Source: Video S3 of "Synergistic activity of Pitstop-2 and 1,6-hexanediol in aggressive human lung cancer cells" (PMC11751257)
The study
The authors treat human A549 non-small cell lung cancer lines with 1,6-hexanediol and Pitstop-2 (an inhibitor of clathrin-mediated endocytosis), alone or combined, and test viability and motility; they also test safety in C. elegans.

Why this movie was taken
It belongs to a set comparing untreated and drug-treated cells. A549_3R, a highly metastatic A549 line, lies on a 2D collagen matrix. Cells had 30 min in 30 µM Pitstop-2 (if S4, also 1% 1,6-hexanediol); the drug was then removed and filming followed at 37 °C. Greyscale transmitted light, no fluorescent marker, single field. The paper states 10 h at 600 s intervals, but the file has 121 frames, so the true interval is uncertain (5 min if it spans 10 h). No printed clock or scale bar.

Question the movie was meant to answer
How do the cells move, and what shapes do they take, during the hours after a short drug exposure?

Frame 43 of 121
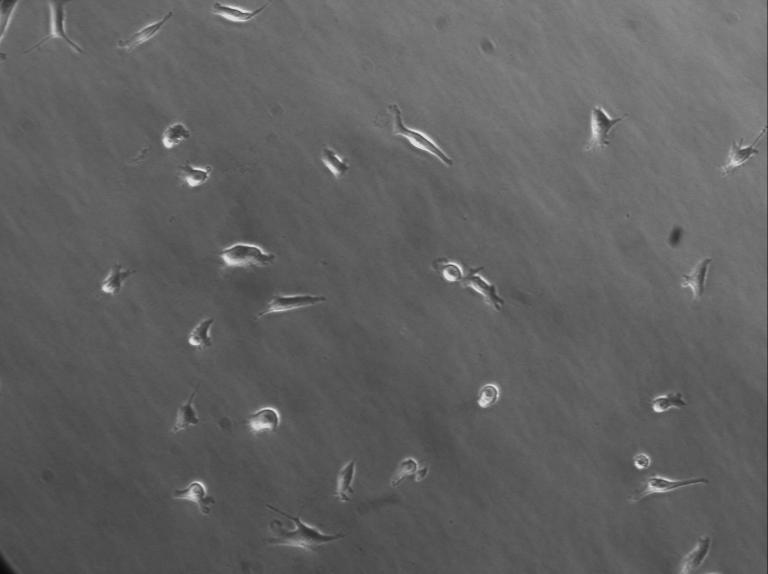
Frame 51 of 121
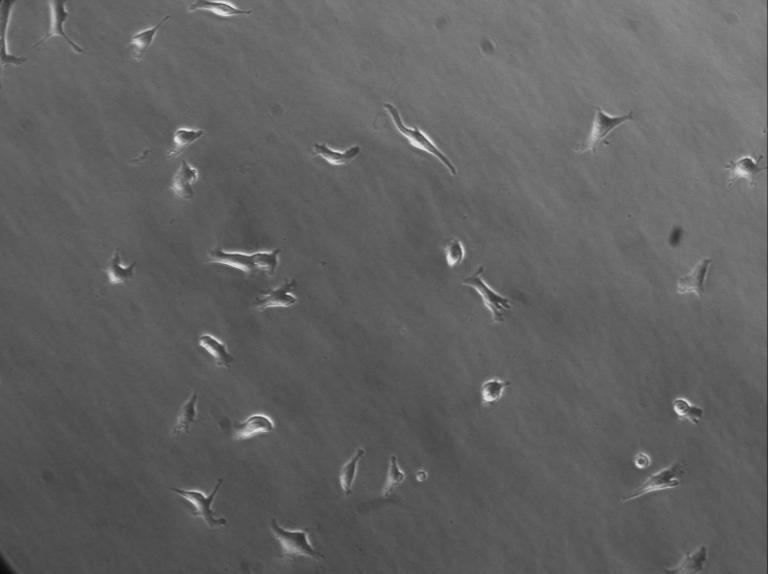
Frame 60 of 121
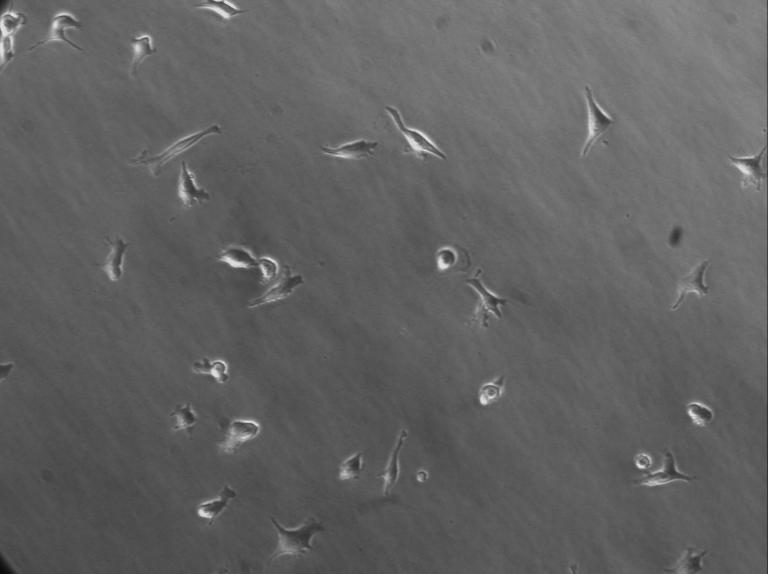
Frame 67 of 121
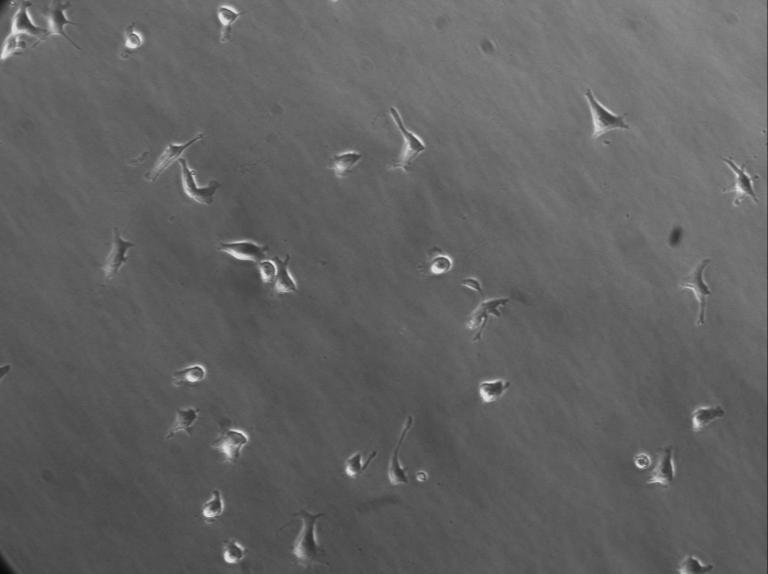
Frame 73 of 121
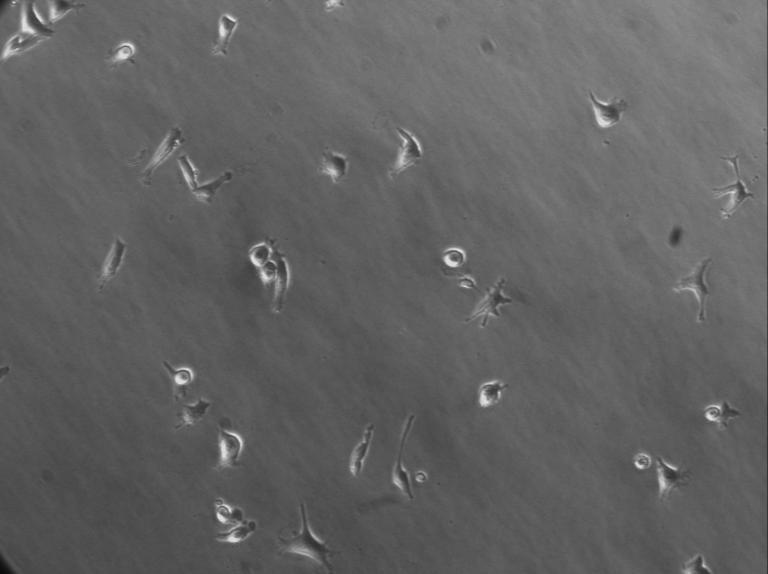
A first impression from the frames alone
A thin protrusive skirt travels repeatedly round the rim, reverses direction, and later keeps a near-constant period. Seen: a thin, flat edge is on different sides of the round body in successive frames. It runs one way, then the other, then makes about three laps, the first two of roughly nine frames each, with little net movement. Inference: a circulating actin wave or rotating lamellipodium acts as a failed symmetry-breaking state. Established: lateral actin waves occur in spreading cells, and Pitstop-2 reversibly affects Rac1 elsewhere. A regular lap in a carcinoma cell after washout is worth measuring.

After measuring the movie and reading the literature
One cell's edge circles its body three times
In one lung-cancer cell (1 of 118 cell tracks in four films), filmed after the drug Pitstop-2 was washed out, a thin flat protrusion ran round the rounded body, reversed, then made about three laps of roughly nine frames each while the body swung in a small circle and went almost nowhere; the cause was not tested.

First, what could not be tested: these films have no actin marker, no fast imaging and no replicate, so the nature of the moving edge, its mechanism and any drug effect are all untested. What follows concerns one cell, 1 of 118 tracks in four films.

A migrating cell normally picks one front. This A549_3R cell, in what is most likely Video S3 because supplement file 1 is a document, instead sends its front round and round.

The event is real. A thin dark sheet sits outside the rounded body and moves to the neighbouring side in most frames. By eye it runs clockwise on screen, turns back near frame 47, makes about one counter-clockwise lap to frame 61, then from about frame 66 makes three clockwise laps. A polar measurement gives 3.16 laps in frames 66-96, best period 9.25 frames, coherence 0.91 against 0.12 for the opposite direction. Shuffled frames (95th percentile 0.44) and random reversals of each step (p about 0.0005) do not give this, though the window was chosen after the event was seen. Lap times run from 9.7 down to 7.6 frames: near-constant, shortening. The counter-clockwise lap is measured too (-1.04). The first clockwise lap is not: the automatic value is -0.01, because the mask fails where a neighbour touches, so that lap and the first reversal rest on the eye. Hand angles were not blind and differ from automatic ones by a median 22.5 degrees.

Net movement is small (7 px over a 135 px path), but the body is not still: it orbits three times in step with the skirt. Body winding alone proves little, since other tracks wind as much. A rotating wave and an extremely tight circular crawl cannot be told apart here.

The detector scored the target at 0.89 and nothing else above 0.73; four of the other high scorers were viewed and do not circle. Counts are 1 of 35 tracks in this film, 0 of 33 untreated, 0 of 27 and 0 of 23 in the other two. That cannot show a drug effect, and the control has half the frames. Pitstop-2 reversibly locks Rac1, but earlier work reports motility back within 30 min of washout.

The source paper, in the passages read, Fig. 2 and the supplement, reports nothing on protrusion dynamics. The nearest paper opened already notes lateral waves round the circumference of spreading cells; melanoma lamellipodia oscillate end to end and models give spiral GTPase waves. What is left as new is the slow, repeated lap (45 min if the film spans 10 h, 90 min at 600 s) in this one carcinoma cell: a new case of a known kind.

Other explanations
1. A polarised cell crawling in a very tight circle rather than a wave round a body (about 0.35, an alternative wording of the same event, not exclusive of it). FOR: the centre orbits 3.19 times, locked to the skirt. AGAINST: orbit radius about 7 px is below body radius about 11.6 px. Untested: cytoskeletal imaging would separate them.
2. Independent blebs or random protrusions aliased by the interval (about 0.08). FOR: coarse sampling; lap times vary from 7.6 to 9.7 frames. AGAINST: sign-flip null p about 0.0005; intermediate positions on every lap. Fast imaging not available.
3. Circus movement, one hyaline bleb circling a rounded cell (about 0.10). FOR: round body, circling, reversal (established knowledge; no paper found). AGAINST: edge flat and broad, period tens of minutes.
4. Optical or relief-shading artefact (about 0.01). Shading is fixed in direction and cannot rotate; other cells in the same light do not score.
5. Pitstop-2 after-effect through Rac1 (about 0.1). FOR: Pitstop-2 reversibly locks Rac1 (PMC10354767). AGAINST: motility returned within 30 min of washout there; 0 of 23 tracks in S4; no enrichment can be shown.
6. Contact with the neighbour starts or reverses it (about 0.15, untested). FOR: contact before frame 38 and near 40-43. AGAINST: the measured laps come after separation, though a small body connected to the branched cell lies near by.

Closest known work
Nearest opened: PMC3914813 (Formation of Transient Lamellipodia, a model). It states that a variety of spreading cells exhibit lateral waves travelling around their circumference, citing Doebereiner 2006 (not opened), and that protrusions travelling along the perimeter are known. Same: circumferential travel. Differs: the lamellipodial cycles it quotes last minutes, and the passages read do not show a carcinoma cell with repeated whole laps of tens of minutes. What is left as new: the slow lap time, the repetition, and the body orbiting in step, in one A549_3R cell.
PMC5436877 (opened): melanoma lamellipodia, random, persistent or oscillating between two ends. Differs: back-and-forth, not circling.
PMC7929972 (opened): GTPase/actin models with spiral waves and edge deformation. Differs: theory.
PMC7380942 (opened): Rac1/Rho waves; the words searched gave no rotating protrusion.
PMC10354767 (opened): Pitstop-2 locks Rac1 and stops lamellipodia, reversible on washout. Differs: no rotating front in the passages read.
PMC3305346 (opening of abstract only): shape waves along the Dictyostelium boundary.

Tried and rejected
First polar kymograph used a mask that lost the dark core in many frames; replaced by a convex hull. Screening by centroid-heading winding was rejected because jitter of nearly static cells also winds 2-3 turns or more. First detector run returned no output; rewritten. Some galleries of other cells were centred wrongly (compact-cell panel; a check crop) and were not used; the compact cell near (492,390) was viewed in a check, every fourth frame only, and shows no evident circling skirt. Drug link rejected as unsupported. The earliest lap (38-46) is not confirmed automatically. The frame interval could not be settled.

